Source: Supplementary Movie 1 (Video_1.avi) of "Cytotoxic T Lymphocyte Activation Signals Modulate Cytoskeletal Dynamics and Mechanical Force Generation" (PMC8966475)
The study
The authors activate naive CD8+ T cells from OT-I mice in culture for three days with peptide-MHC and the co-stimulator B7-1 (two signals, 2SI), or with these plus the cytokine IL-12 (three signals, 3SI). They then compare the cells on a stimulatory surface, examining the cytoskeleton, lytic granules and forces at the contact, which models the immune synapse.

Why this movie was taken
It is the rapid imaging of granules near the plasma membrane. One 2SI cell (left) and one 3SI cell (right), both live, sit on glass coated with anti-CD3 antibody. Both express Lamp1-RFP, a lysosomal membrane marker used here to label lytic granules, which appear as bright spots in greyscale. TIRF microscopy shows only the zone close to the glass. Images were taken every 100 ms for about 100 s, within 1 to 15 min of adding cells to the glass; the printed clock counts from the start of the recording. Scale bar 5 µm.

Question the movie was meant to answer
How are lytic granules distributed and how do they move at the contact, and does this depend on how the cell was activated?

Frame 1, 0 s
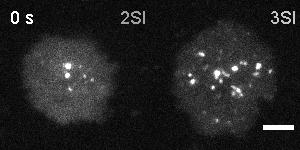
A cytotoxic T lymphocyte kills by secreting perforin and granzymes from lytic granules, which are lysosome-related organelles carrying Lamp1 in their membrane. When T cell receptors engage, here through anti-CD3 on the glass, the cell spreads, actin is remodelled and the centrosome typically moves toward the contact. Dynein and kinesin carry granules along microtubules, and cortical actin can hinder or position them before they dock and fuse. The experiment asks whether adding IL-12 during priming changes how granules are supplied to this contact and how they move there.

Both cells have already attached and spread, with footprints roughly 15 µm across or slightly more, so receptor engagement began before the clock started. The 2SI cell has only a few granules within TIRF reach: two bright ones near the centre and several fainter ones nearby. The 3SI cell holds well over a dozen, scattered from the middle toward the edges, some in clusters or elongated shapes that could be touching granules or tubular lysosomes. IL-12 priming may therefore bring more granules to the membrane, or simply yield more granules per cell; TIRF cannot see deeper ones, and this is one cell of each kind. The diffuse haze is probably Lamp1-RFP in the plasma membrane or unresolved compartments. A single frame cannot show movement or fusion.

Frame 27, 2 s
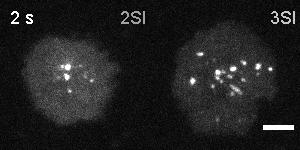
In the 3SI cell, granules are exchanging between the TIRF zone and the cytoplasm above it within seconds, while several others barely move. One granule right of centre is barely detectable at first, brightens within about half a second, then dims again while travelling roughly 1 µm toward the cell middle. That steady inward path suggests transport along a microtubule, probably by dynein, with the granule dipping toward the membrane and lifting away. It stays a compact spot with no spreading cloud of Lamp1, which argues against fusion.

Near the cell's left margin, the smaller granule of a pair dims over about half a second from 1.2 s while edging toward its larger neighbour, and is lost beside it by 2 s. This stepwise fading with movement fits lifting away or sliding behind the neighbour better than fusion. Two adjacent granules on the opposite side draw together into one unresolved spot.

The 2SI cell changes less: its two main granules shift only slightly, as if tethered or confined by cortical actin, while small neighbours brighten or fade. With fewer granules in view, it also offers fewer chances to see movement.

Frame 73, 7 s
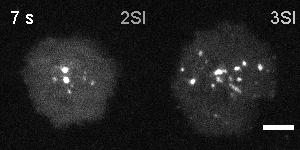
The 3SI cell moves a granule outward in a rapid run, evidence that motors as well as exchange in depth rearrange its granules. A small granule emerges beside the large, nearly fixed left-margin granule just before 4 s, travels about 1 µm toward the edge in roughly 0.4 s, and dims on the way. A faint spot then settles farther along the same path, about 1.5 µm from the start, and brightens by 7 s. The near-continuous path makes a single granule likely, lifting slightly off the membrane during transport. A speed of about 2 µm/s fits a microtubule motor, probably kinesin since the run is outward; actin flow would be far slower.

Elsewhere in this cell, movements of about half a micron go in different directions: one central granule shifts outward while another moves inward and brightens. The outermost right granule fades without a visible Lamp1 cloud. Clustered granules overlap into an elongated patch, while the tubular structure stays put.

In the 2SI cell, the two main granules drift together by about half a micron, perhaps carried by shared actin or a centrosome-linked array, and a small neighbour becomes unresolved from the upper one.

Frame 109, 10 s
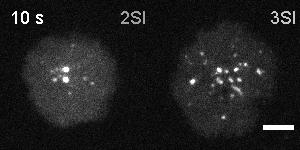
The 3SI cell is moving at least one granule in a fast run followed by a pause, the pattern expected of motors on microtubules. The left-margin granule waits briefly, then covers about 2 µm along the cell edge in under 2 s, mostly within the first second. It pauses for about a second and dims by 10 s, leaving a faint streak nearby. At over 1 µm/s, actin flow is an unlikely driver. Because the path follows the margin, it could be kinesin or dynein on a curved peripheral microtubule. The dimming shows no spreading Lamp1 cloud, so lifting away fits better than fusion.

Near the lower margin, a faint granule is lost from view, and by about 9 s a brighter one sits roughly 1.3 µm away and holds its position, possibly caught at the membrane. The central patch resolves into separate granules, supporting clustering.

The 2SI cell's main pair stays almost fixed, but dim granules emerge beside it and near the upper edge, so this cell also exchanges granules with deeper cytoplasm.

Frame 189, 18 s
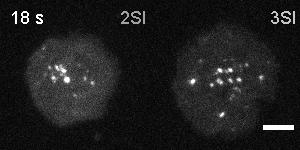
Both cells keep renewing the set of granules within TIRF reach, and the contrast between them narrows. In the 2SI cell, the upper of the two main granules dims and shifts slightly while two or three neighbours brighten from about 13 s, forming a short chain. Granules are probably arriving from a reserve above the contact, so "almost fixed" now fits only the lower one. A faint granule also emerges near the upper left margin.

In the 3SI cell, the large left granule, bright and nearly fixed until now, abruptly loses more than half its signal near 14 s and regains it about 0.4 s later at the same spot, while its neighbours do not change. A brief excursion away from the membrane on a lateral tether would explain this; rapid exchange of granules at one site is possible.

One granule right of centre creeps about 1 µm inward over 8 s, roughly ten times slower than the earlier edge run. Retrograde actin flow, or a motor working against a tether, could explain this. The tubular structure bends and fades in pieces, as if lifting away or remodelling. Upper peripheral granules dim, while the lower granule brightens and stays within half a micron, supporting retention near the membrane. No spreading Lamp1 cloud marks a fusion.

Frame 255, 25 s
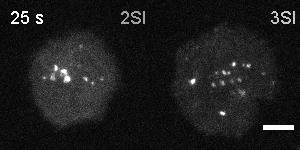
The 3SI cell appears to hold some granules laterally while letting them move toward and away from the membrane. Its lower granule fades almost completely by 22 s, then is bright again by 23 s at nearly the same spot. A tether or microtubule end could allow this, though replacement is possible; my earlier "retention near the membrane" was too strong. The central row dims almost in place, while one granule leaves the row above and moves about 1 µm outward, brightening. The right-hand granule disappears without a visible cloud. Where the tubular structure used to be, a slightly elongated granule brightens near 25 s and stays compact, so Lamp1 does not spread there and approach to the membrane is more likely than fusion.

In the 2SI cell, a granule below centre brightens, then moves inward by about 1.3 µm in 2 s while dimming, a path that fits dynein drawing it inward and slightly off the membrane. The lower main granule elongates on that side at 23 s, so the two have probably met. New granules emerge toward the right and upper edges, confirming active exchange here too.

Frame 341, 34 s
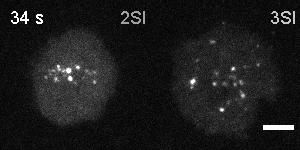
The two cells now differ less in granule number than in where granules reach the membrane. The 2SI cell gathers about a dozen in a narrow central band and leaves most of its footprint empty, whereas the 3SI cell supplies both centre and periphery. In the 2SI band, one granule right of the main pair brightens almost in place from 26 to 29 s and stays within half a micron, suggesting delivery from above followed by capture. The upper main granule resolves into a round body and smaller neighbours.

In the 3SI cell, a granule appears near the upper-left margin by 26 s, and both it and the lower granule drift inward at slightly under 0.1 µm/s. Opposite sides converging this slowly fits retrograde actin flow, though microtubule movement could contribute.

Near the lower right of this cell, a granule brightens at 30 s and a second joins it on the inner side by 31 s. At 32 s the outer one vanishes within about 0.2 s, still bright the instant before, while the inner one creeps inward and fades gradually. In human CTLs, loss within a single frame marks fusion when a cloud of released cargo accompanies it (PMC4546685). No Lamp1 cloud appears here, so this is a fusion candidate only; rapid withdrawal remains possible.

The area of the former tubular structure separates into several spots, one bright by 32 s, suggesting remodelling or clustered granules moving in depth.

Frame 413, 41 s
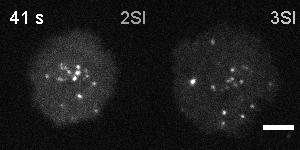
The 3SI cell now moves granules outward as well as inward. A granule newly emerging in the upper left at 34 s brightens by 35 s, travels about 2 µm toward the margin, at first at about 0.5 µm/s, and is lost near 40 s. That directed outward path suggests a microtubule motor, probably kinesin. The earlier granule near the upper-left margin is a different one: it stays within about half a micron, so its inward drift has slowed or stopped. A small companion of the large left granule heads the opposite way, more than 1 µm inward, before fading. Several granules appear toward the lower-right margin by 36 s; two remain there, and the lower granule edges slightly outward. Granules only a few microns apart thus move in opposite directions, which a uniform inward actin flow would not produce.

The 2SI cell loses its bright upper main granule between 34 and 36 s. It dims over about a second without an evident Lamp1 cloud, so lifting away is likely. The lower one creeps sideways at about 0.1 µm/s. A granule right of the band steps inward by about 1 µm near 40 s to join it. Others emerge in the previously empty lower footprint from 36 s, one brightening and drifting inward, so delivery here is not confined to the central band.

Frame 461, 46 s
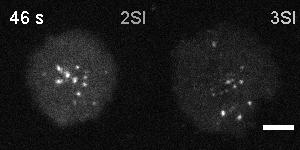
The 2SI cell carries a granule from its periphery into the central group, direct evidence that transport helps concentrate granules there. The granule appears abruptly near the upper-left margin by about 43 s, holds for over a second, then moves inward by roughly 2 µm from 44 to 45 s, briefly reaching about 2 µm/s, and slows beside the central granules. That speed and pause favour a microtubule motor, probably dynein, over actin flow. At the same time, the middle bright granule, which had joined the group from the right, slides a further 1.5 µm toward the arriving granule over about 2 s. It can be followed throughout, so granules move within the group as well as into it.

The 3SI cell loses the large left granule that had stayed nearly fixed since the start. It is at full brightness just before 43 s and gone within about 0.2 s, without sideways travel. Such abrupt loss makes it a fusion candidate, but Lamp1 does not spread around the site afterwards, and this granule had already dimmed and recovered once, so rapid withdrawal remains equally possible. Two lower-right granules creep inward at about 0.1 µm/s, compatible with slow actin flow, leaving this cell's left half almost empty of granules.

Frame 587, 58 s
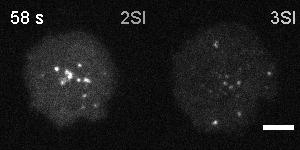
The 2SI cell is packing its granules into a tighter central assembly while the 3SI cell keeps renewing granules near its edge. In the 2SI cell, a chain of small granules between the upper-left granule and the centre draws inward over several seconds, leaving a compact cluster by 58 s. Two granules to its right also come together, elongated but still not clearly merged. Slow gathering suits dynein pulling toward a centrosome near the contact, though actin flow could help.

In the 3SI cell, the long-lived lower granule dims at 50 s while a faint one appears about 1.5 µm closer to the margin and is bright by 54 s. Both are visible at 50 s, favouring replacement over travel. Another emerges at the right margin by 54 s. The lower-right granule elongates at 49 s and by 51 s resolves into two about 1 µm apart. Either a second granule arrived or an overlapping pair separated. The outer one then dims over about half a second and is gone by 54 s, which fits lifting away, while the inner one remains. The central granules crowd at 56 s, then separate and dim. No Lamp1 cloud marks a fusion.

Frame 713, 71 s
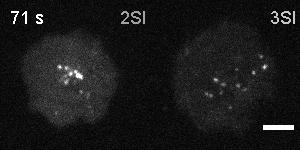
The 2SI cell completes its central gathering without visibly fusing the granules into one body. Its two right-hand granules draw inward and overlap by 60 s, and the upper-left one reaches the group by about 64 s. From 67 s the bright mass resolves into a chain of distinct granules within about 4 µm. This supports clustering, perhaps around the centrosome, and tempers my earlier "compact cluster". A lower granule moves about 1 µm inward before dimming, leaving fewer peripheral granules. Near the lower-left margin, a granule flashes: it appears at 68 s, is bright for about half a second and has faded by 69 s in nearly the same place. It may have touched the membrane briefly and left; fusion on arrival is possible, but no clear Lamp1 cloud follows.

The 3SI cell shifts its supply to a broad band from centre to right margin. Its upper and lower granules fade nearly in place by 64 s, without a visible Lamp1 cloud; withdrawal is likely. Several granules emerge near the right margin from 60 s. Two central granules and one near that margin stay almost fixed from 62 to 71 s, suggesting tethering or docking. Between them, an elongated granule emerges at 67 s, moves over 1.5 µm outward within 3 s, then bends and fades. Such a stretched, moving shape suggests motor pulling on a tubular compartment, or two granules in tandem.

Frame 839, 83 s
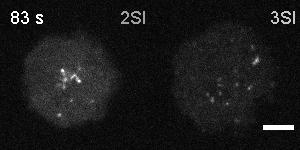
The 2SI cell keeps its granules gathered centrally but free to rearrange, which fits a shared hub such as the centrosome. The two upper-left granules draw together, overlap near 79 s and separate again by 81 s, so they clustered without lasting fusion. By 83 s the group opens into two short arms. At the lower-left margin, a granule brightens by 75 s at the site of the earlier flash and stays within about half a micron. That site may capture granules repeatedly, so this cell can also hold granules peripherally.

The 3SI cell continues to redistribute granules along its right side. The granule near the right margin I considered possibly docked dims in place over about a second and is gone by 73 s, so its retention was temporary. A brighter granule just outside it, which arrived at 71 s, drifts slightly inward and fades by 77 s. Below them, another moves outward about 1 µm by 75 s, then broadens and dims. A bright, elongated signal emerges above this granule at 81 s and moves about 2 µm along the edge by 83 s. It can be followed throughout at about 1 µm/s, a motor-like speed. Two central granules dim almost in place, suggesting withdrawal. No clear Lamp1 cloud establishes fusion.

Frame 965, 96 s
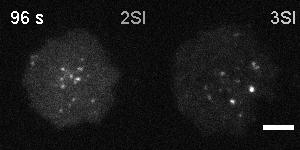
The 3SI cell now holds some granules at fixed sites away from its centre while their distance from the membrane varies. The signal right of centre shifts outward by about 1 µm near 85 s and is back by 87 s, either one granule moving or two exchanging brightness. It then stays within half a micron, dimming at 92 s and becoming the brightest by 96 s. Tethering with movement in depth fits, though crowding of unresolved granules could also brighten it. A lower granule emerges by 88 s, holds until 95 s, then dims without a Lamp1 cloud. A faint neighbour creeps inward at about 0.1 µm/s before brightening. The elongated signal that ran along the right edge resolves into two granules by 86 s, so two granules had probably travelled together.

The 2SI cell keeps its central group within about 4 µm, but dimmer and more separated, as expected of granules around a hub rather than fused together. Others come and go near its upper-left margin, and more emerge toward the lower right, so peripheral delivery continues. Near the upper margin, a faint granule emerges at 95 s and moves more than 1 µm inward in about a second, so inward transport continues too. The difference between the cells is one of bias, not exclusive routes.

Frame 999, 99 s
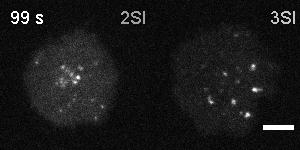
The 3SI cell now sends granule material outward from sites where it had been held, so my "fixed sites" describes a temporary state. The bright granule right of centre stays nearly still until 98 s, broadens, then shifts about half a micron outward and extends a tail of roughly 1 µm toward the margin. Such a directional shape suggests a kinesin-pulled tubule or a neighbour departing along a microtubule; Lamp1 spreading after fusion would more likely form a diffuse cloud. Near the lower-right margin, a brightening granule resolves into two about 1 µm apart, and the outer one dominates by 99 s. Splitting and arrival of a second granule look alike.

The 2SI cell retains its central group, still multiple granules within about 4 µm. Two granules emerge near its lower-right margin, one possibly moving outward by over 1 µm, while an upper-left one edges inward. The recording ends with continuing exchange, a more central bias in this 2SI cell, and no established fusion in either.

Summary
Both cytotoxic T cells had already spread on anti-CD3 when recording began, and both kept exchanging Lamp1 granules between the contact and deeper cytoplasm. Motors on microtubules probably deliver granules, while tethers or cortical actin may hold them briefly. Neither carrier was imaged in these cells.

The 3SI cell began with nearly twenty granules across centre and periphery. It made fast outward and edge runs near 4 and 8–9 s, slow inward drifts at 26–34 s, and another outward run at 34–40 s. It abruptly lost a lower-right granule at 32 s and a long-held left one at 43 s, and shifted its supply toward the right side after 60 s.

The 2SI cell began with few granules, gained a central band by 34–41 s, and carried one inward from the periphery at 43–46 s. It gathered them more tightly at 58–71 s, but they later separated, so they clustered without evident lasting fusion. Peripheral delivery continued to 99 s. Neither cell showed an established fusion with the membrane.

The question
The movie answers the question partly. The 2SI cell favours a central group about 4 µm wide, clearest at 71 s. About 15% of its granules lay beyond half the contact radius in the first 10 s and 38% in the last 10 s; in the 3SI cell the share stayed at 36–50%. The central bias of the 2SI cell is therefore real for this pair, but weakens. Both cells show pauses, slow drift, directed steps and movement in depth. Tracked granules spread almost equally, with a mean squared displacement near 0.03 µm² over 1 s in each, so I see no difference in overall mobility. The 3SI excess in number at 0 s is largely gone by 41 s.

One cell per condition cannot show that IL-12 causes the difference in distribution. Contact age could also differ between these cells.

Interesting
1. The visible granule population changes within 100 s: it roughly doubles in the 2SI cell, from about 7 to 13–14, and falls from about 17 to 10–12 in the 3SI cell. Bleaching exaggerates the loss, since the diffuse Lamp1 signal halves there, but a fall remains after allowing for it. The cells may be at different stages of granule recruitment; I am less sure of this cause. Timing many cells from first contact, with matched volume imaging, would test it.

2. The 2SI granules gather, overlap and separate, suggesting a shared hub such as the centrosome. In the same study's EB3 movie, microtubules converge on a hub at the contact in both a 2SI and a 3SI cell. A hub alone would not explain the difference between conditions; how strongly granules are drawn to it might. That is a guess. Co-imaging granules and microtubules, then inhibiting dynein, would test it.

3. The large 3SI granule stays nearly fixed for 43 s, then disappears within about 0.2 s. Loss this sudden, with a cloud of cargo, marks fusion in human CTLs (PMC4546685), but no Lamp1 cloud appears here. The same granule had lost more than half its signal near 14 s and recovered 0.4 s later, so it could also leave the membrane quickly. I am unsure which occurred. The movie contains no confirmed fusion to show what a Lamp1 cloud would look like. A pH-sensitive granule-cargo reporter would identify fusion, while simultaneous widefield imaging could reveal withdrawal.

